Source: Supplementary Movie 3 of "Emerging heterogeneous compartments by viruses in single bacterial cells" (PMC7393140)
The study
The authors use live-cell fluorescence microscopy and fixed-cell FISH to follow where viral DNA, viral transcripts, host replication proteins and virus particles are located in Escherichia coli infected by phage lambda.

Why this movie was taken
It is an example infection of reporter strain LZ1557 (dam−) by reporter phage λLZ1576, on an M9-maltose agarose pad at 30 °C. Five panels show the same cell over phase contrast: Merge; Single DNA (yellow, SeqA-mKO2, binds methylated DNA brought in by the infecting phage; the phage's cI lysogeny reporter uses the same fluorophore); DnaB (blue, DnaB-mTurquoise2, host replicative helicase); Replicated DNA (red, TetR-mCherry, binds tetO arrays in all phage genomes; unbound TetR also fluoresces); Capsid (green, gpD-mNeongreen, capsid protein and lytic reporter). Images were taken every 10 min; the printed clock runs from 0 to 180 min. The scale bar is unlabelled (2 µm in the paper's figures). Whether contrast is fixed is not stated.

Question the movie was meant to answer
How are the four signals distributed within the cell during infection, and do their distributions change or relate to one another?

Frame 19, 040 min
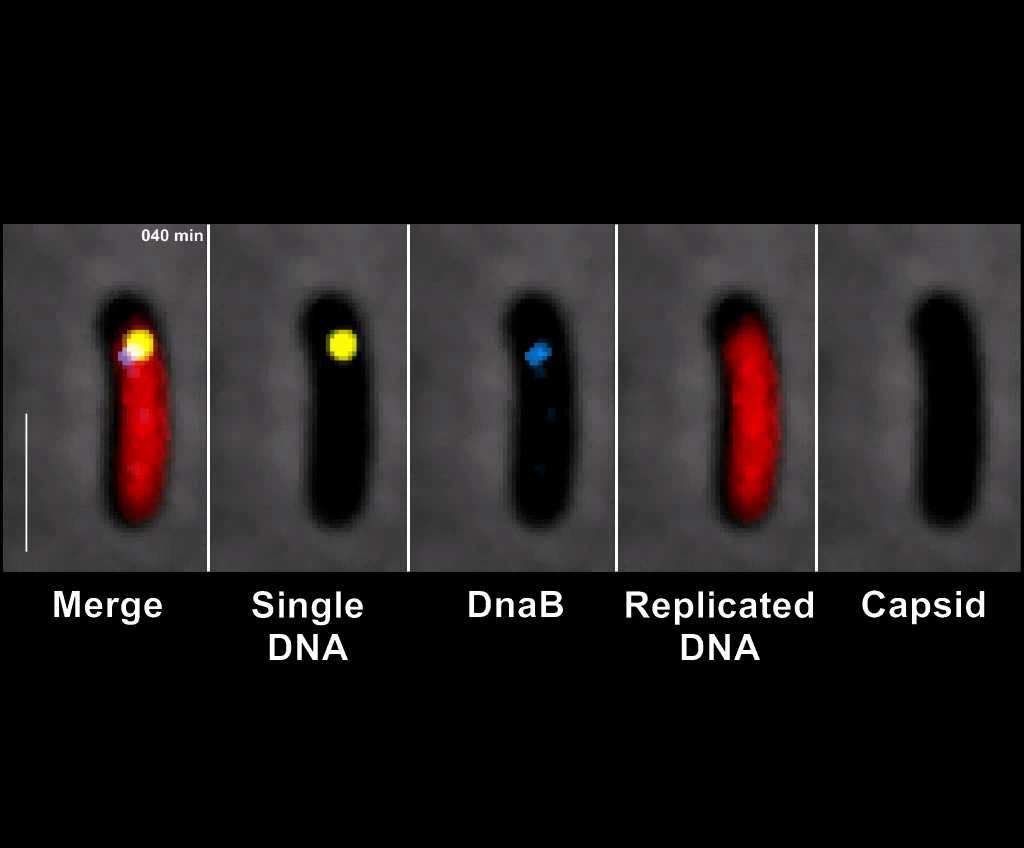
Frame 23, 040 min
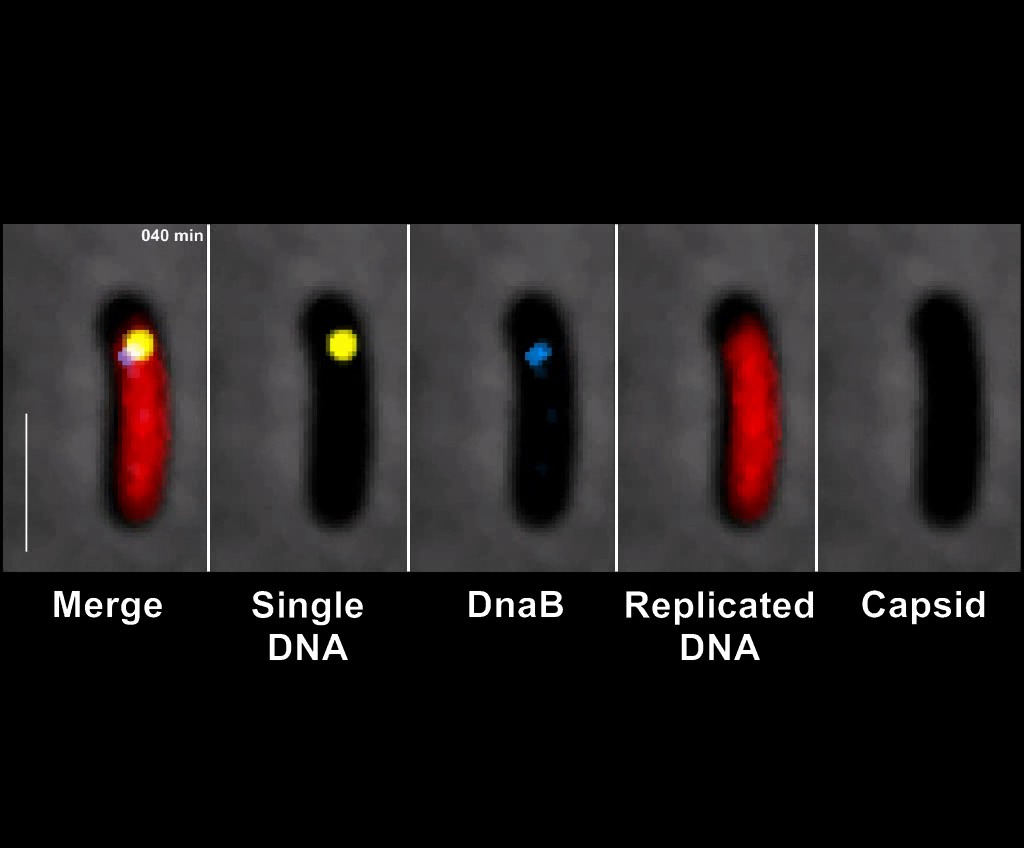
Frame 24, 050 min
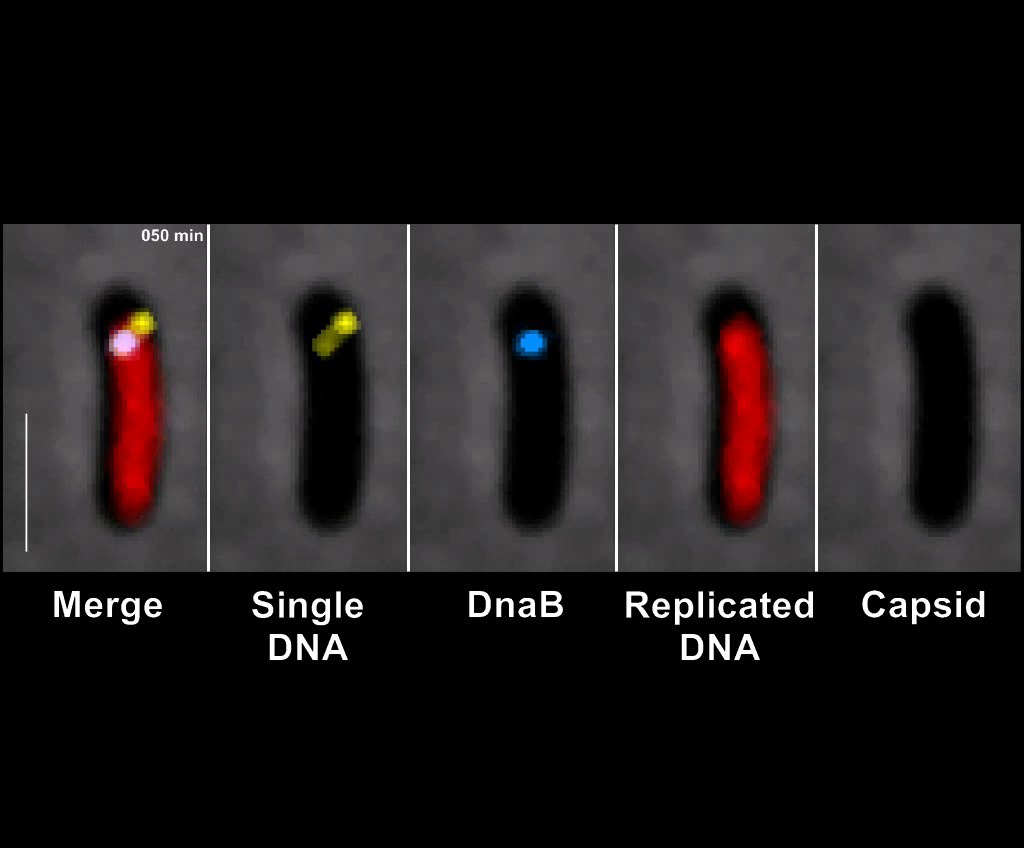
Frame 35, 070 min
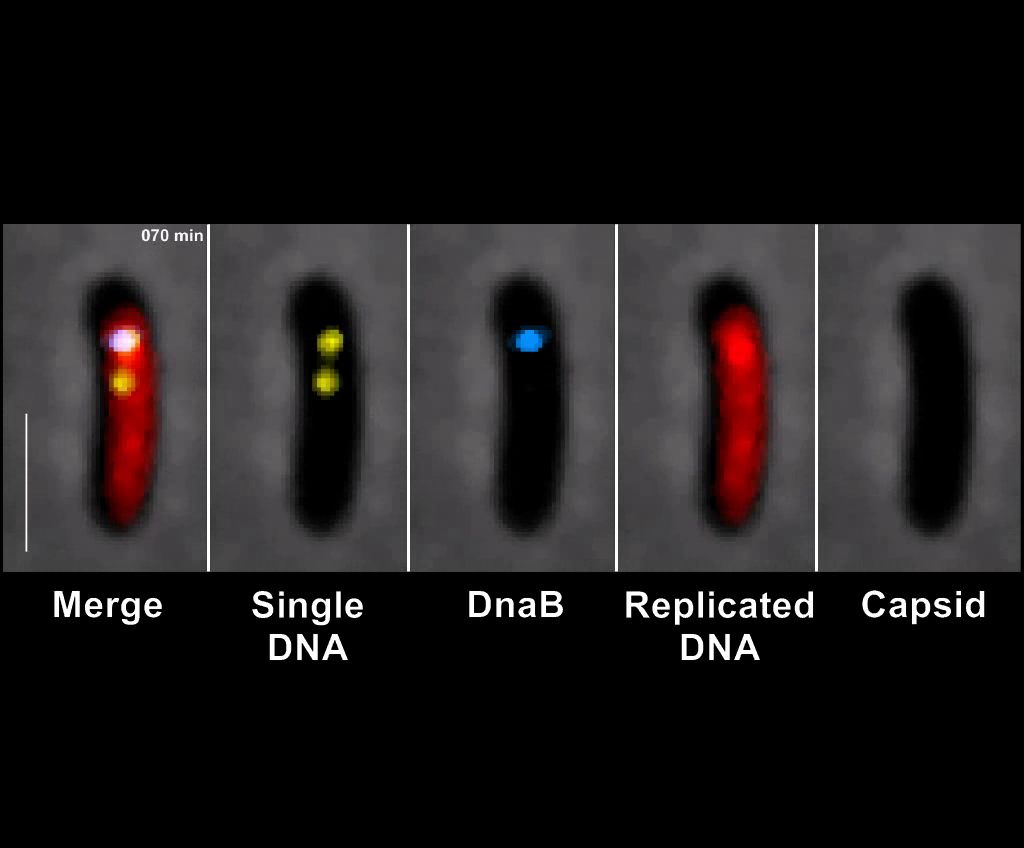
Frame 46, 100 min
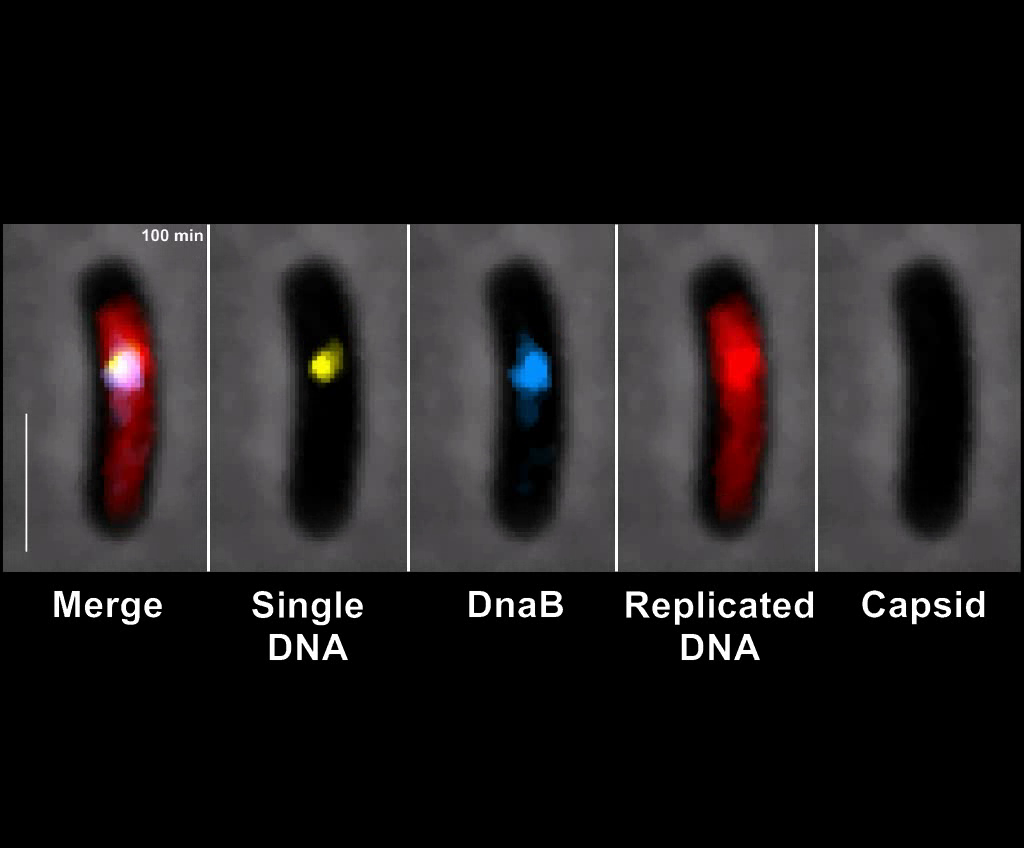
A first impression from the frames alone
Helicase signal at the phage DNA pulses, and SeqA splits when DnaB is strong and fuses when it is weak. Seen: DnaB is weak and elongated at 40 min, bright and compact at 50, nearly absent at 60, bright at 70, weak at 80 and bright again at 90-110. SeqA is one bright mass at 40, 60 and 80 min, when DnaB is low, and two parts at 50, 70 and 110, when DnaB is high; 90 min (one SeqA focus, strong DnaB) is the exception. TetR is already enriched beside SeqA at 60 min, when DnaB is missing. Inference: phage replication may run in bursts, with helicase loaded as parental strands part and released as they regroup, rather than as one continuous factory. The notes treat the 60 min loss alone; the recurring relation to SeqA splitting is not explained. Focus change is the main rival, although SeqA stays sharp at 60 min. Bleaching cannot explain the recoveries.

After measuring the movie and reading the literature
Helicase spot blinks once; no proven DNA link
In one virus-infected bacterium the spot of host helicase at the viral DNA nearly vanishes in a single picture and is back in the next, but its brightness does not reliably follow whether the labelled parental viral DNA looks like one spot or two.

The tests that would settle this (depth stacks, unclipped intensities, finer sampling, many cells) cannot be run on these movies, and the coupling test I could run came out against the claim.

Lambda must borrow the host helicase DnaB to copy its DNA. The first reader saw the DnaB spot at the infecting DNA flicker, and proposed that it fills when SeqA-marked parental strands part and empties when they regroup.

The flicker is partly real. The movie holds 19 independent images. In 1 of the 8 in question, displayed DnaB almost disappears: 488 at 50 min, 4 at 60, 463 at 70. SeqA stays compact and bright at 60 min, TetR is already locally enriched, and faint DnaB specks elsewhere are not reduced, so a dead channel or whole-cell defocus is unlikely. The lows at 40 and 80 min are modest.

The coupling is not supported. Five of 8 images agree with it, 80 min is ambiguous because the SeqA mass is elongated, and 90 and 100 min disagree. The exact test gives p=0.29, with little power. In Movie 4, which has two lytic sites, 4 of 8 site-times at 40-70 min agree and 4 disagree: the upper site has its weakest DnaB when SeqA is already split, and the lower keeps strong DnaB with one focus three times. The upper site does show a weaker transient low, so fluctuation without coupling may recur at 1 of 2 sites.

Display matters. The authors chose contrast so that only foci show. In their fixed-contrast images the same cell has spots only modestly above diffuse DnaB. Clipping therefore turns modest changes into presence and absence. No depth stacks are described, so axial movement or spreading of the spot remains possible; my focus measure was uninformative.

The paper already contains most of this. Fig. 1f plots the 60 min gap without comment in the text read; Fig. 1e skips that time. DnaB duration is summed over times when a focus is present. The supplement says parental strands shuffle, DnaB need not stay with them, and replication can run below DnaB detection. The laboratory's earlier work used SeqA focus division and noted that replicated DNAs do not always separate. At host forks DnaB stays about 15 minutes, which does not exclude loss between images 10 minutes apart.

Judgement: one dip of untested cause in one cell, plus ordinary parental-strand motion. Intermittent helicase loading is possible but unproven; pulses locked to SeqA splitting are unsupported.

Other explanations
1. Replication bursts, helicase loaded as parents part and released as they regroup (first reader). For: 5 of 8 images. Against: 90 and 100 min, 4 of 8 site-times in Movie 4, p=0.29. A single DnaB stays bound about 913 +/- 508 s at host forks, though short phage rounds could still fluctuate between images 10 min apart. About 5%.
2. Real transient DnaB dispersal or gap between rounds, unrelated to SeqA splitting. For: dip then recovery with sharp SeqA and enriched TetR; far-field DnaB not lower; weaker low at 1 of 2 Movie 4 sites. Against: one time point, clipped display, no depth stack described. About 30-35%.
3. Focus or axial movement of the DnaB spot. For: widefield, no z-stack in the Methods read; DnaB and SeqA are offset at 40-50 min. Against: SeqA compact at 60 min, so whole-cell defocus is unlikely. Untested directly.
4. Lamp or filter failure at 60 min. Against: faint specks away from the site are slightly brighter than at 50/70 min. About 5%.
5. Bleaching: cannot give the recoveries; agrees with the reader.
6. Per-frame contrast: autoscaling would brighten, not empty, the 60 min panel (inference). Fixed scaling is not stated for the movie.

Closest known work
Nearest: PMC7393140 (source, opened): same cell; plots the 60 min gap and explains SeqA/DnaB separation by strand shuffling; does not comment on the gap or relate DnaB level to SeqA splitting. All that is left as new is naming one uncommented dip.
PMC5303824 (opened, passages): same lab, SeqA-mKO2 in dam- cells; one focus becomes two after first replication, and replicated DNAs do not always separate; no DnaB.
PMC5403216 (opened, passages): host DnaB stays at the fork about 15 min, polymerase only seconds; host chromosome, not phage.
PMC8266626 (abstract only): DnaB highly stable at forks in vitro.
PMC4204900 (abstract only): SeqA structures relocalise abruptly in uninfected E. coli.
PMC3640518, PMC4926192 (abstracts only): lambda P binds/sequesters DnaB.
PMC3349717 (abstract only): turn-off of early lambda replication.

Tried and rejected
Phase-contrast sharpness as a focus test: same number at every time, uninformative. Intensity-versus-splitting test: p=0.29 and 0.26, only 3 two-focus frames, so it cannot exclude a weak link; Movie 4 (4 of 8 agree) also counts against. Whole-channel failure at 60 min: far-field specks not reduced. The first separator search failed; panel edges were found in a check. Movie 4 half-cell sums use a fixed midline and include diffuse DnaB. Saturated SeqA and DnaB pixels forbid true totals. Searches found no paper on pulsed DnaB at lambda sites; limited search, not proof of absence. The call budget was exhausted before Supp. Figs 1 and 5-15 could be viewed.

